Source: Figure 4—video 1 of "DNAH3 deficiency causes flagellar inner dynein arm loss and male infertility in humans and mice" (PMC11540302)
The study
DNAH3 is a heavy chain of the inner dynein arms, motor complexes attached to the microtubule doublets of the sperm flagellum. The authors study men with infertility who carry DNAH3 variants, and Dnah3 knockout mice made with CRISPR-Cas9 (C57BL/6J embryos, 1 bp insertion in exon 13), to test what the protein does in sperm.

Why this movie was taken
It is the wild-type (control) recording for computer-assisted sperm analysis (CASA), paired with a second movie of sperm from knockout mice. Sperm were collected from the epididymis (the text says cauda epididymis), incubated and recorded under a phase-contrast microscope. The caption of the paired movie gives HTF medium at 37 °C for 10 min; this caption does not give the medium or time. Single panel, greyscale, with no fluorescent marker. There is no printed clock, scale bar or label; frame interval, duration and magnification are not stated. Three wild-type mice were analysed.

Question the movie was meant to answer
How many sperm are present in the sample from wild-type mice, and how, if at all, do they move?

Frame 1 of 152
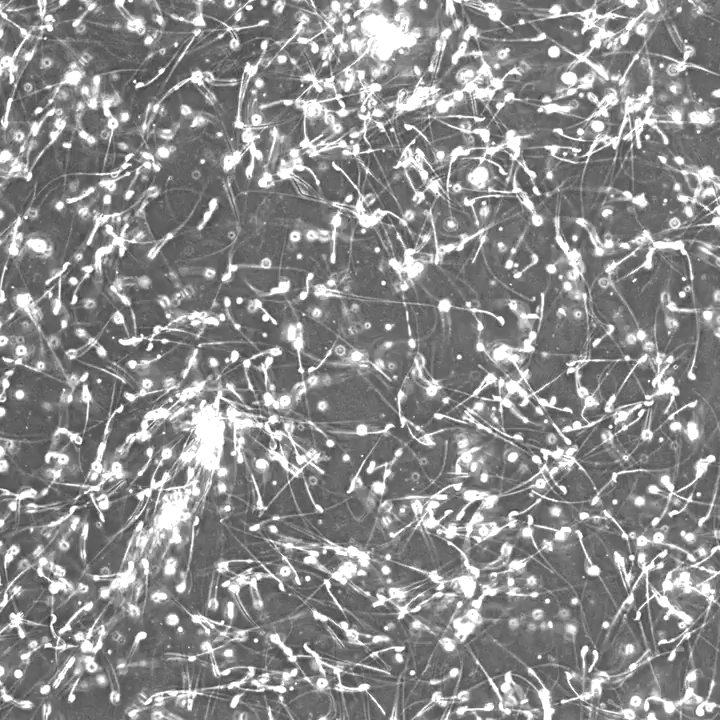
The wild-type epididymis has released a dense population of mature sperm, hundreds in this field, crowded enough that their tails cross. Each mouse sperm carries a compact head, a thicker midpiece wrapped in mitochondria, and a long, thin principal piece. Here, bright heads lead into bright, rod-like midpieces and then faint tails, with phase halos exaggerating their thickness.

Inside the flagellum, dynein arms on the microtubule doublets use ATP to slide neighbouring doublets. Because the doublets are tethered, sliding becomes bending, and switching activity between sides sends waves down the tail. From work on other cilia and flagella, outer arms mainly set beat frequency and power, while inner arms, the class that includes DNAH3, shape the bend. These sperm should have intact DNAH3, so they set the baseline for judging the knockout.

Many tails are gently curved and others nearly straight, but one instant cannot separate beating cells from still ones. Some sperm are gathered into clumps, the largest with tails streaming out roughly in parallel; this could be head-to-head agglutination or sperm not yet dispersed from the epididymal mass. The small round bodies among them are probably shed cytoplasmic droplets, other cells or debris, along with out-of-focus heads, so counting every bright spot would overstate sperm number.

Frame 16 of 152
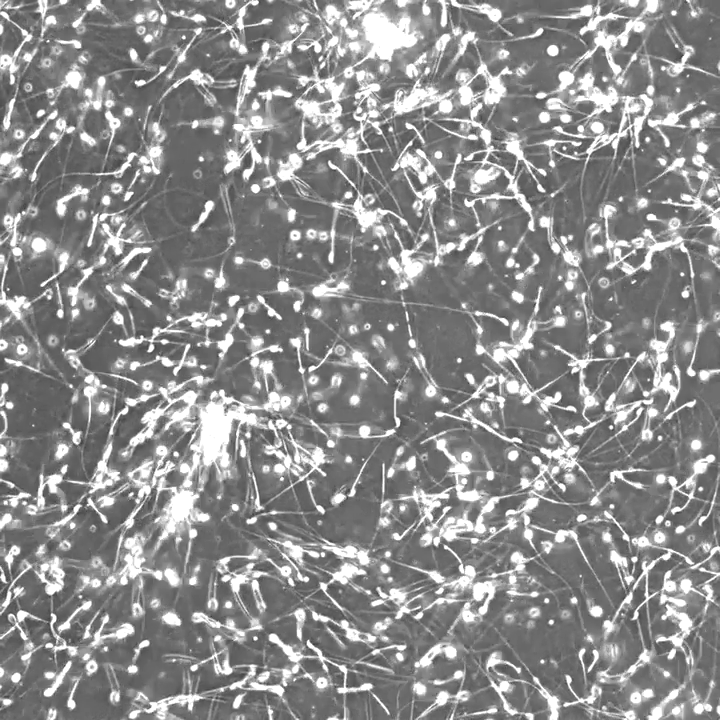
Many of these wild-type sperm are motile: their flagella are converting ATP-driven dynein sliding into bends that push cells to new places and orientations. Between the crowded patches, the arrangement of heads and midpieces has changed almost everywhere. A few small round bodies in the open area and several sperm have barely moved, so bulk flow cannot explain the reshuffling. With the frame interval unknown and cells crossing constantly, I would not put a speed on it.

The sperm that hold position could be immotile, or stuck to the glass or to neighbours; at this sampling I cannot tell beating in place from rest.

The large clump has shifted only slightly, by about a quarter of its core's width, and the smaller mass has shifted with it, so the pair is not firmly anchored. The smaller mass has become more compact, with filaments radiating from it, and the dense stream beyond it has thinned. Sperm there have probably swum away or been pulled around by neighbours' beating. This loosening slightly favours an epididymal mass still dispersing, though agglutinated sperm tugging on each other could look similar.

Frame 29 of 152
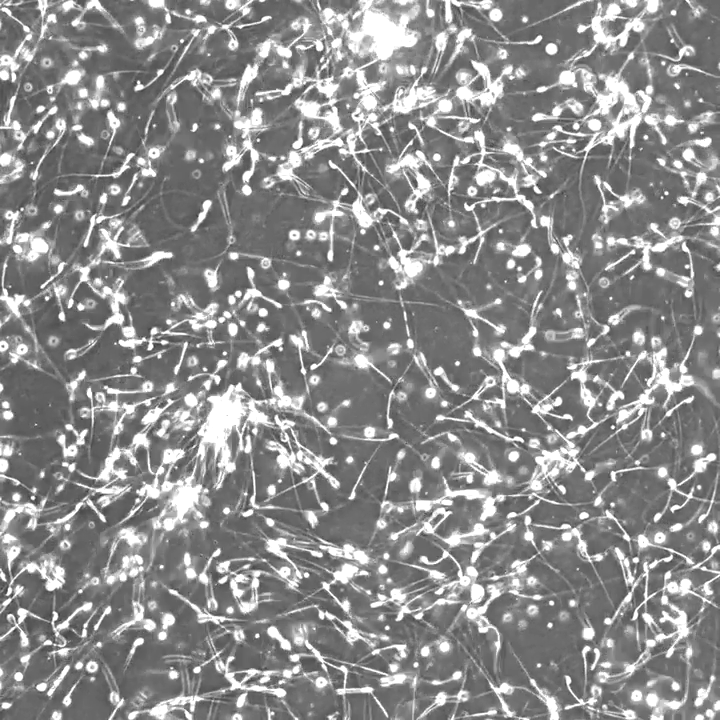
The wild-type flagella keep generating bends, and sperm now separate better by what those bends achieve. In the open lanes, many heads and midpieces are replaced or reoriented from one sampled moment to the next, as expected of free sperm swimming through. One sperm at the edge of an open lane flexes its front widely from side to side yet creeps forward by only about a third of a head-plus-midpiece length, so strong bending does not guarantee fast travel. Others keep the same place and posture throughout, and are probably immotile or firmly stuck. A faint striped fan beside one such group keeps much the same pattern, so it is probably an out-of-focus, nearly still tail rather than a beating one.

The large clump leans and broadens while its trailing strands splay, and its core moves by nearly half its width with the smaller mass following at the same spacing. The two are therefore travelling together, if slowly; net thrust from flagella in the clumps is one likely cause. I would withdraw my lean toward dispersal: the smaller mass alternately frays and tightens without clear loss, which fits agglutination equally well. Another loose group, far from these clumps, looks denser now, although crossing sperm could give that impression.

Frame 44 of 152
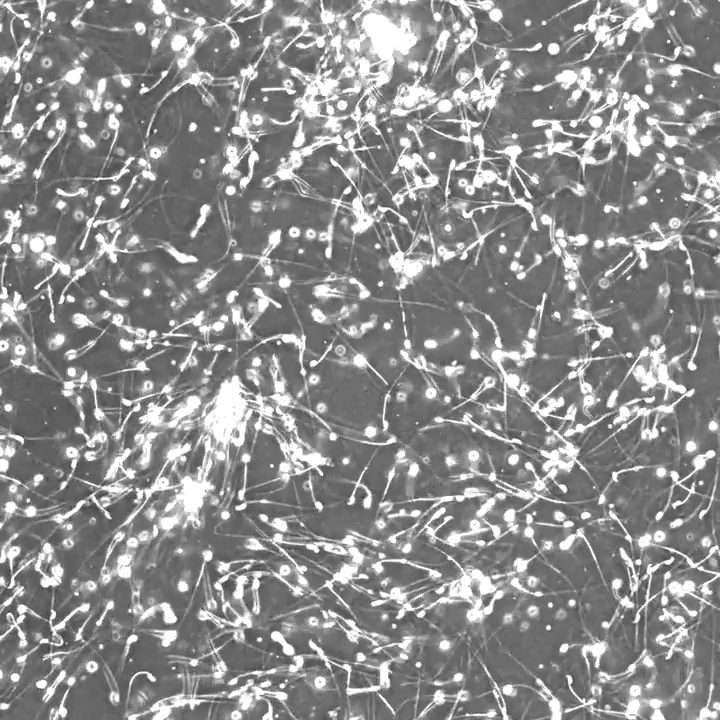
Flagella here carry some cells forward much less directly than others. In the open lane above the large clump, one sperm tips its head and front midpiece one way, straightens, tips the other way and returns, while its front advances by less than half a head-plus-midpiece length. A trailing tail follows it, so this is probably a free but slow swimmer whose wide lateral swing wastes much of its thrust. A second sperm ahead of it also swings its front but covers nearly twice that distance toward a row of three round bodies. The sampling is too coarse to give a beat frequency.

Nearby, a short sperm and the three round bodies hardly move, so drift is not carrying these cells. Free sperm keep replacing one another in the lanes. A healthy wild-type sample thus mixes faster, slower and apparently still cells, and the knockout must be compared by their proportions.

Both clumps persist and edge along together at unchanged spacing; their fraying is no more than moment-to-moment fluctuation. The distant loose group has spread again, so its earlier density was probably transient crossing rather than growing agglutination.

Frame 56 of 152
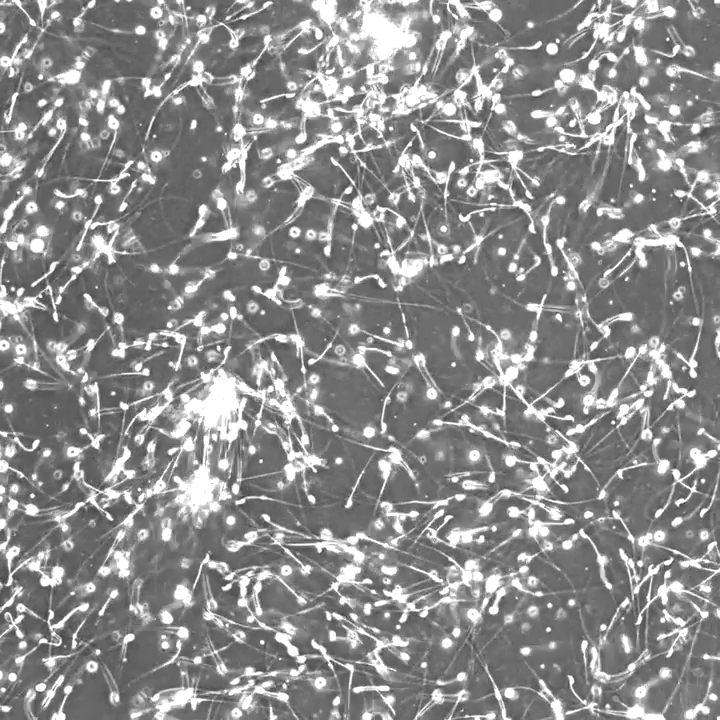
The wild-type flagella still deliver enough thrust to clear and refill the open lanes. Two strongly curved, blurred sperm that lay in the central lane have gone, and others now cross nearby, while the adjacent round bodies and a long arched sperm hold their positions. The leading of the two sperm above the large clump now swims on past the row of three round bodies toward the crowd beyond. Several midpieces appear as doubled parallel outlines, but motionless sperm show them too, so they mark cells out of focus rather than sideways beating.

The slower sperm swinging its front end above the large clump now reaches further along its own axis, its head lying roughly a midpiece length beyond its earlier position. It got there while still changing angle from side to side, as expected of a slow swimmer with a wide head swing.

The large clump alternately narrows and broadens, and strands still run between it and the smaller mass. Both cores shift again, the smaller one less, and the line joining them begins to swing round. Sperm in the clumps probably deform them and supply some net thrust, though nothing here shows which cells push.

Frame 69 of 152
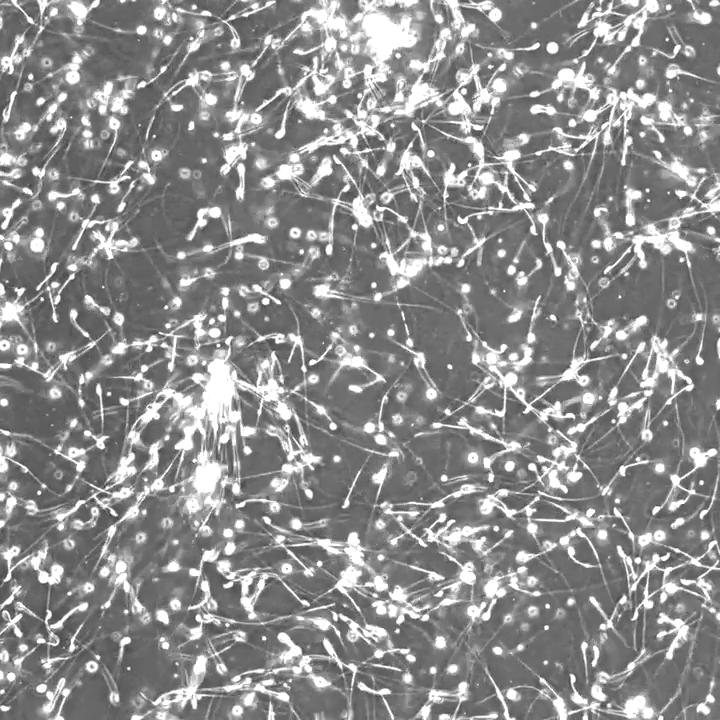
Flagellar thrust now moves the wild-type sperm at two scales: free cells pass through the lanes, and the two linked clumps shift as a pair. In the central lane, a sperm with a doubled outline has gone and a hooked one beyond it has been replaced, whereas the row of three round bodies and a nearly straight sperm to the side of the clumps hold their places.

The slow, front-swinging sperm now lies with its head still closer to those round bodies, and its midpiece is extended. A further advance along its own axis, by about half a head-plus-midpiece length, fits slow, inefficient swimming.

The large clump broadened, then narrowed until its trailing strands ran nearly parallel, while the smaller mass tightened, frayed and tightened again. Meanwhile both cores travelled nearly half the large core's width in the same general direction, keeping their spacing. Flagella in the clumps probably pull unevenly yet leave a net push, though local flow or unseen connecting strands could help. Both aggregates remain, so this interval still does not separate agglutination from incomplete dispersal.

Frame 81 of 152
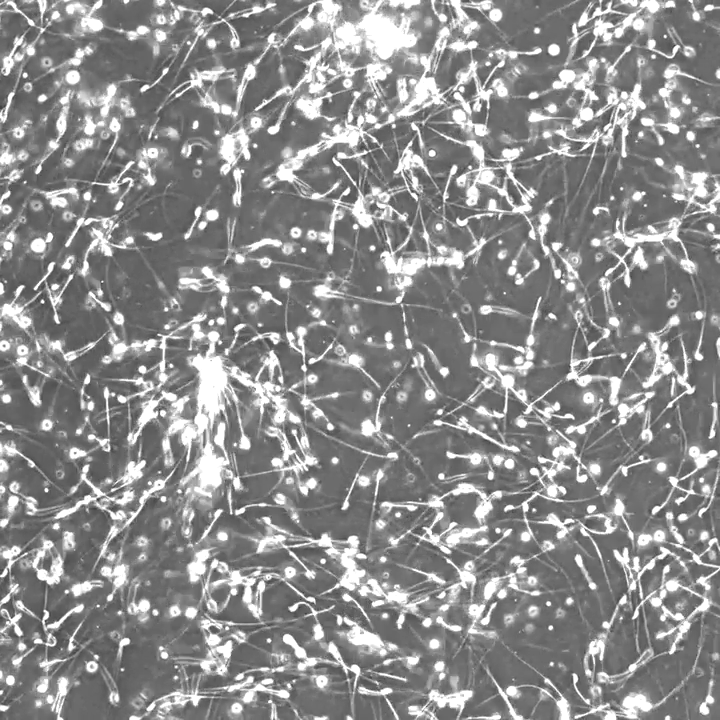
Free wild-type flagella continue to propel sperm through the lanes. In the central lane the hooked sperm leaves early in this interval, and curved cells with doubled outlines have since appeared farther along the lane, while the row of three round bodies and the straight sperm beside the clumps stay put. The slow, front-swinging sperm now lies with its head nearer those round bodies, which fits slow progress.

The large clump splays again: its nearly parallel strands open into a fan, while the smaller mass loses its compact outline and frays. Both cores move on together by more than a third of the large core's width. Several strands beside the large clump end in head-like swellings pointing outward, but these heads keep their places in the field while the core moves past. Many of them are therefore probably stuck bystanders, with tails lying under or across the clump's path, rather than members of it. Their outward direction does not show how the clump's own cells are joined, so head-to-head adhesion and tail entanglement both remain possible.

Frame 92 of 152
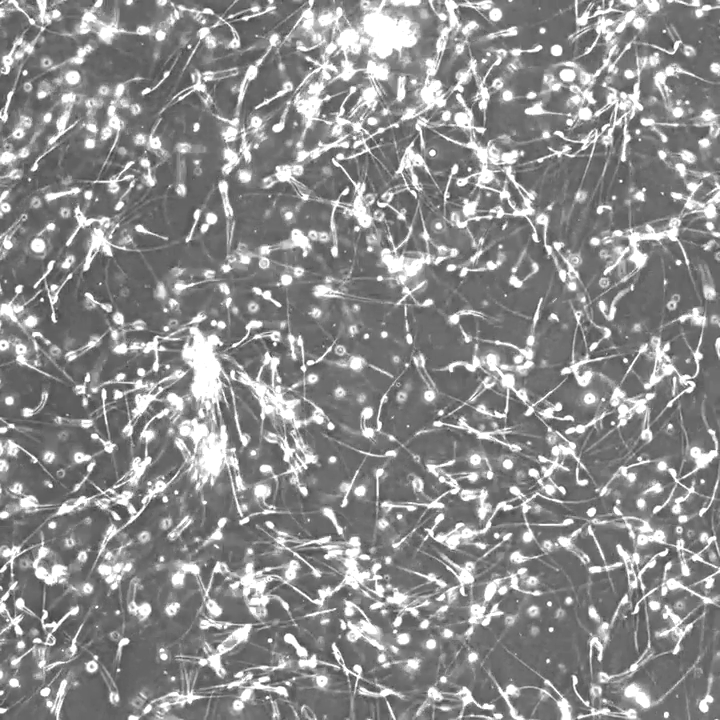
The wild-type flagella continue to turn bends into forward travel, even in the slow, front-swinging sperm. Its front end passes from an arch into an S-shape, curves again and comes to lie over the row of round bodies, which stay nearly in place. Opposite bends along one cell fit a wave passing along the flagellum, and the cell has gained more than half a head-plus-midpiece length. Wide lateral swinging probably wastes much of its thrust.

The two clumps keep travelling together, the cores moving about half the large core's width while the line between them continues to turn. The large core leans and narrows as it moves off from sperm along one flank, leaving a widening gap; those flank sperm mostly keep their positions, as does the head of a long strand on that side. The gap therefore probably reflects the clump moving past sperm stuck nearby, not attached cells being gathered into a bundle. Elsewhere, a doubled outline disappears early from a small group whose core remains, so one sperm there swung aside or left.

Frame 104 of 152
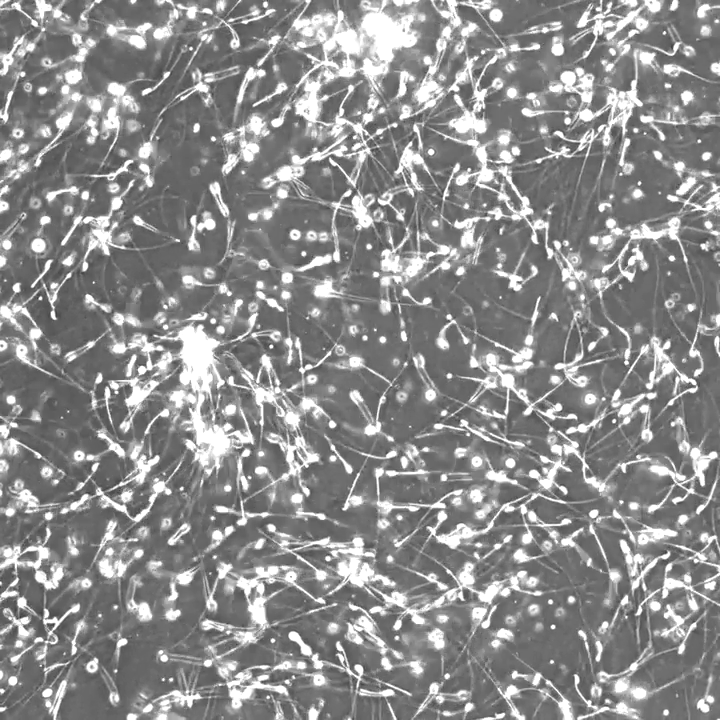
Some held wild-type flagella keep bending without carrying their cells away, most clearly in the open space beside the large clump. One sperm there curls into a hook, then nearly closes into a ring, is lost from view, and what is probably the same cell reappears first hooked and then almost straight with a doubled outline. The bright body at its base hardly moves. Dynein-driven bending is probably swinging a cell pinned at that point, partly out of focus.

The row of three round bodies is clear again, because the slow swimmer has moved alongside and now has its head beyond the far end of the row. Its front swung across the row and off again on the way, so part of its apparent advance at any moment is lateral swing, but its progress along its own axis continues.

The two clumps move on together by about half the large core's width and keep turning as a pair, while the smaller mass draws together. The strands flanking the large clump look looser as it leaves them behind; most stay where they were, consistent with stuck neighbours rather than cells shifting within the clump.

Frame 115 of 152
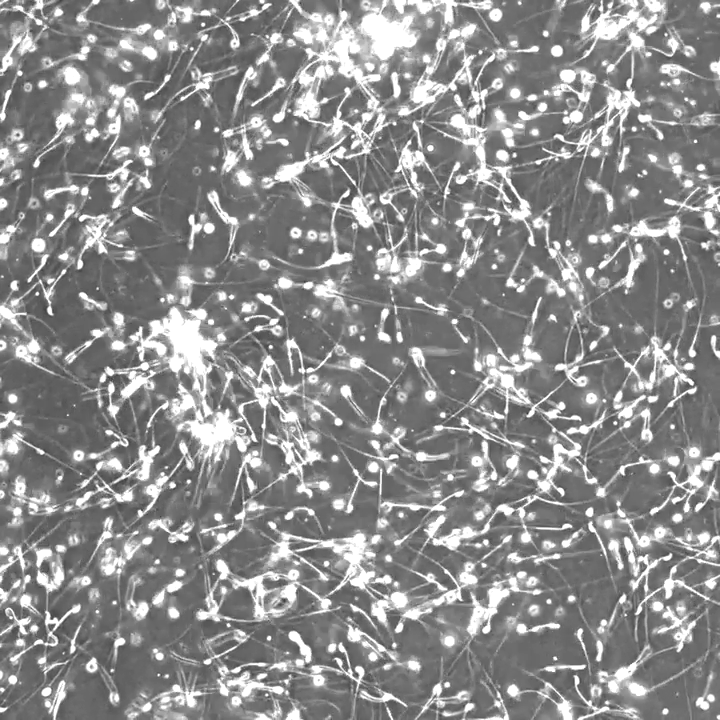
Some wild-type flagella keep bending through repeated cycles while held in place. In the crowd below the two clumps, a group of sperm opens into a loop, closes into a bright knot, then opens twice more, ending as a ring with doubled edges. One or more tails caught there are probably curling and uncurling, though crossing sperm could contribute to the loop. Beside the smaller mass, what is probably the hooking sperm from my last note fades, returns curved and changes shape again around the same bright body, which fits a cell held there, though several out-of-focus sperm cross this space.

Near the row of three round bodies, the slow swimmer now trails a long, curved tail, and its front has reached just past the foot of an arched neighbour. It has gained about a third of a head-plus-midpiece length since the last note.

The large clump broadens and its core travels on by more than half its width, pulling slightly ahead of the smaller mass, which follows in the same general direction. Strands below the smaller mass run nearly parallel, as if trailing, and others still bridge the two. Sperm in the pair probably supply the net thrust, although pulling by unseen strands or local flow would look the same.

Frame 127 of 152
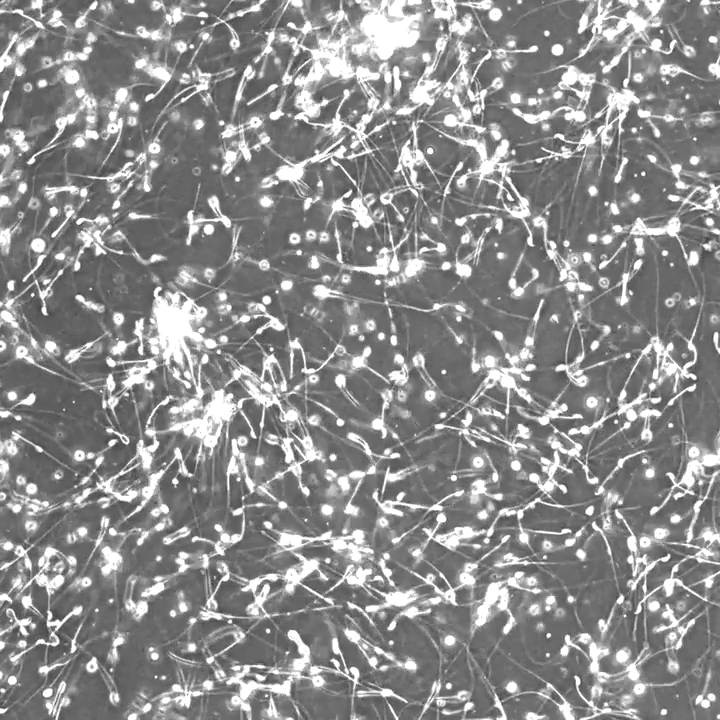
The wild-type flagella convert bending into travel at very different rates. In the open space beyond the clumps, one sperm curves, hooks, straightens partly, blurs and recurves while its front creeps out from a group of stationary sperm into the lane. Large posture changes with so little displacement suggest a slow swimmer, perhaps with its tail still dragging on its neighbours. Near the row of three round bodies, which again holds still, the sperm with the long curved tail now lies further along its own axis, past its arched neighbour, having gained about half a head-plus-midpiece length.

The ring below the clumps reopens, briefly brightens, then is lost among roughly straight strands. I would therefore soften my last reading: its loops may have been free sperm turning and crossing rather than tails held there.

The smaller mass frays and broadens while the large clump's core narrows and leans away. Even so, both cores travel about half the large core's width in nearly the same direction, with strands still bridging them. Sperm attached to them probably pull unevenly but still leave a net push.

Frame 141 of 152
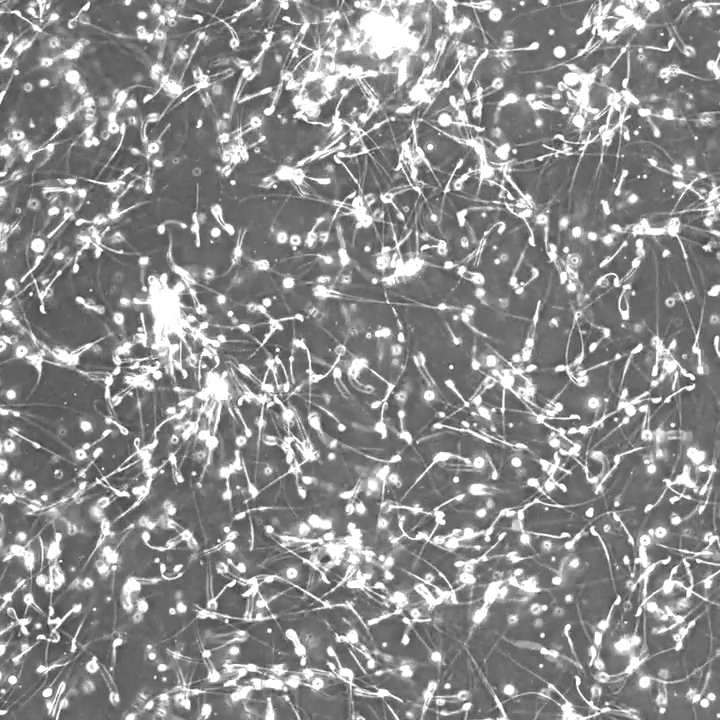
The two clumps keep travelling together, with no clear closing of the distance between them. The smaller mass's bright core becomes more compact and moves ahead, mostly in the second half of the interval, while the large clump moves on in nearly the same direction. Strands on the smaller mass's far side spread into a longer, looser fan, but the head-like swellings at its outer edge, including one large round body, stay where they were. The fan therefore lengthens mainly because the core leaves stationary sperm and round bodies behind; it does not show that tails are caught in the core. Rounded fronts project from the large clump's leading edge, so some of its cells probably face the direction of travel.

In the open space beyond the clumps, the slow sperm from my last note crosses toward a strand of stationary sperm; it blurs and elongates, then hooks on reaching them. Nearer the large clump, an arched sperm straightens and its front reaches slightly outward. The slow swimmer that passed the three round bodies bends strongly as it runs into a small stationary group beyond its arched neighbour, where I lose it; its net progress up to there is clear.

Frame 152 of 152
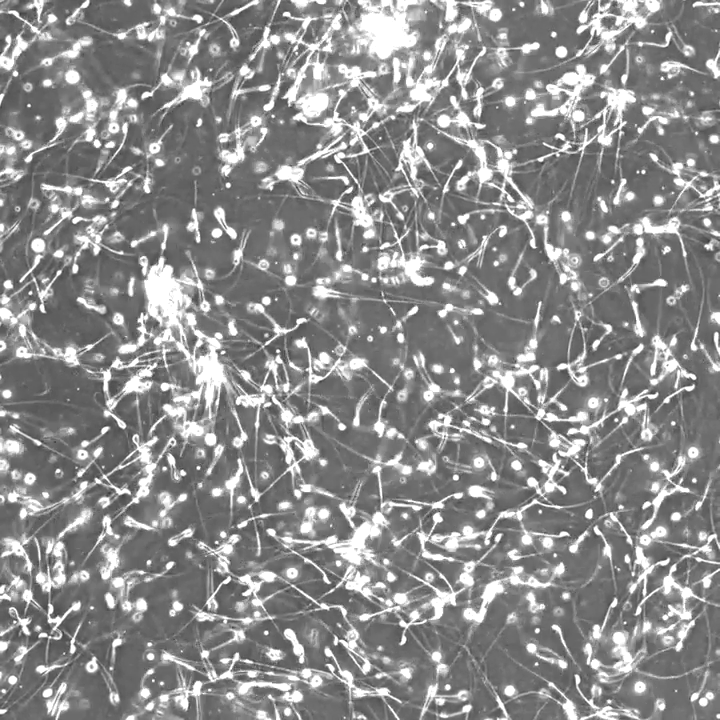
Dynein-driven bending continues to the end of the recording, both in travelling sperm and in sperm that are held. Just outside the smaller mass, one sperm's front arches over, straightens, hooks more tightly and straightens again, while the rest of the cell stays nearly in place. This is a clear repeat of active bending without progress. The strongly hooked cell in the open space blurs, leaving only faint strands, then can no longer be identified, so it may have swum off or out of focus.

The two clumps travel on together by about half the large core's width and keep their spacing, the smaller core lengthening as it leaves its outer fan of stationary sperm and round bodies behind. At the large clump's leading edge, one projecting sperm stretches out and hooks repeatedly, so cells facing the direction of travel are active, though I cannot tell how much they pull. The loose group below also draws into a brighter knot, probably through crossing or tugging.

This wild-type field therefore contains abundant, visibly motile sperm, but the crowding and clumps prevent me from judging a reliable count or progressive fraction by eye.

